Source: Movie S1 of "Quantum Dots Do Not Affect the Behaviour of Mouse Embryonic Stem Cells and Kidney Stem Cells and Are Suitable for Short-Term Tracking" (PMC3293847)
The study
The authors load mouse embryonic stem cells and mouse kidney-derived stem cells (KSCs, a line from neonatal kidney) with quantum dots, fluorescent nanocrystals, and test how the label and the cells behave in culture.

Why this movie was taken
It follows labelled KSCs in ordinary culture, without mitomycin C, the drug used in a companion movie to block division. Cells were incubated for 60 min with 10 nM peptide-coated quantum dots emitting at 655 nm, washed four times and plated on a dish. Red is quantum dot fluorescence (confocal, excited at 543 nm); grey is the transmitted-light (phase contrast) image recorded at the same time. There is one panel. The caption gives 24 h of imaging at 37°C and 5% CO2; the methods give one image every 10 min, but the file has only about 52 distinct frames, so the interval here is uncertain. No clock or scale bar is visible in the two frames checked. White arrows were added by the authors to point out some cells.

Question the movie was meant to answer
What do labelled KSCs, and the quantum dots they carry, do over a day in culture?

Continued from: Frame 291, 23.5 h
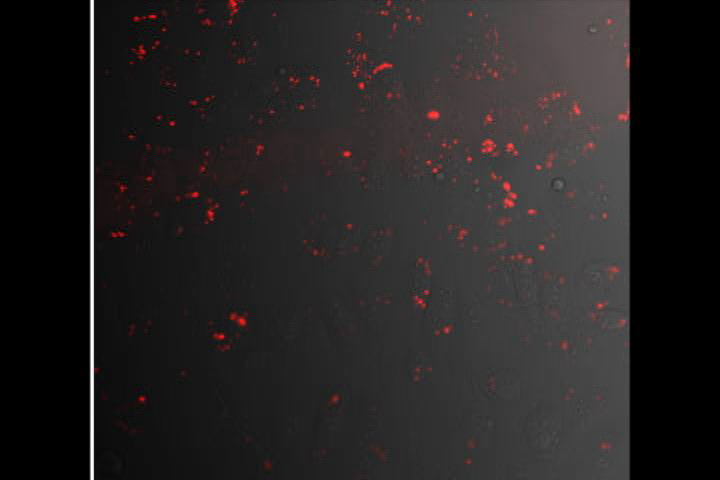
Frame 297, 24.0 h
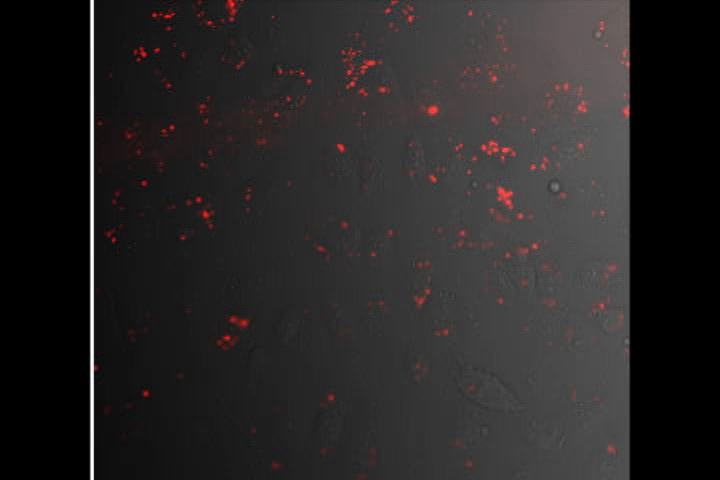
The stem cells end the day still rearranging their vesicles, with no new division visible. In the top ring cell, the curved bar breaks into a row of beads by 24.0 h, so it was mostly abutting vesicles, and the fusion I left open now looks unlikely for most of it. In the upper-right cell, the two clumps loosen into a short row of separate puncta, while the beads below pack into a tighter, branched cluster. Microtubule motors pulling vesicles both ways probably explain both changes. The heavily loaded middle cell keeps its two clusters.

A poorly labelled cell at the lower right, faint and oval before, now has a strongly outlined, tapered body, probably from contracting its margins and thickening. That could be migration or early rounding; the movie ends too soon to tell.

The label remains punctate, mostly in recognisable groups. It has persisted through a day of movement and probable divisions, though the amount in view is somewhat below that of the first two hours. The compact bright body in the upper middle has not dimmed, which argues against general bleaching, although it is near the display limit. How evenly daughters shared the label remains unresolved.

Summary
The kidney-derived stem cells carry quantum dots as a finite store, probably in endosomes and lysosomes, and move it without visibly dispersing it. At 0 h, discrete puncta already border unlabelled centres, probably nuclei, and loading varies between cells. Through about 14 h the cells spread and creep while their vesicles cycle among rings, arcs and clumps. Microtubule motors probably drive this; clumps that reopen into beads argue against complete fusion. The heavily loaded middle cell repeatedly alternates between a ring and two clusters without visible division.

A rounded body in the upper right probably settles and spreads by 10.0 h. Near 15.5 h, paired rounded bodies carrying puncta suggest division. Several poorly labelled cells pull in their margins by 19.5 h, and pinched, labelled pairs at 20.5 and 21.6 h are the clearest probable divisions. Both flatten within about an hour. At 24.0 h label remains punctate across the culture, but the total in view, which rose to a plateau at 9–13 h, has fallen more than a quarter below it.

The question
The movie answers partly. Labelled cells stay attached, migrate, reshape and probably divide, while their dots stay in vesicles that travel with them; comparing 0.0, 4.6, 12.9 and 24.0 h shows this. Puncta in both lobes at 20.5 and 21.6 h suggest that label passes to both daughters, and flattening by 21.6 and 22.5 h suggests that these survive. In the companion culture with division blocked, vesicles form similar arcs and rings, but rounded bodies mostly stay round for hours and I saw no pinched pair that respread. This supports the division reading here. Label in view falls over the day by about a fifth there and a quarter here by the same measure, so the fall needs no division; cells crossing the field edge, focus, export and dimming are possible causes.

I saw no convincing transfer to unlabelled cells. Sharing between daughters remains unresolved, because cell outlines are faint, cells overlap and rounding lifts vesicles out of focus. In rat pancreatic stem cells about half of divisions gave one labelled and one unlabelled daughter [PMC3742022], and mouse embryonic stem cells lost quantum dots mainly by routes other than division [PMC2876065]; neither can be assumed here. Without an unlabelled control, the movie cannot show whether dots alter behaviour. The times assume 24 h across about 51 images; at one image every 10 min they would all be about a third as long.

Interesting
1. Several poorly labelled cells retract and round at 19.0–20.5 h. Plating may have partly synchronised their cycles, or a shared disturbance may have made them contract; interphase cells losing adhesion also round and leave retraction fibres [PMC10165398]. No comparable wave appears in the division-blocked culture, which favours the cell cycle but does not exclude a disturbance to this dish alone. Timing is moderately certain, cause is not. A cell-cycle reporter with temperature and pH logging would separate these.

2. The middle cell keeps returning to two vesicle clusters across a clear centre. Its nucleus may confine vesicles to two sides, or two overlapping cells may be involved. I am confident of the pattern, less of one nucleus. Nuclear, membrane and tubulin markers, then nocodazole, would test this.

3. A compact, isolated bright body near the upper middle appears throughout, including 0.0, 12.9 and 24.0 h, without opening into a ring or chain like neighbouring vesicle groups. It does not dim, drifts further than the width of a typical vesicle ring and then part of the way back, and late on it elongates, with a small satellite beside it near 20.5 and 22.1 h. It could be an extracellular dot aggregate, which could be miscounted as a cell, or a large lysosome or tight vesicle cluster carried by a cell. Its changing shape slightly favours the second. Identity is uncertain; membrane and LAMP1 labelling plus z-stacks would decide.

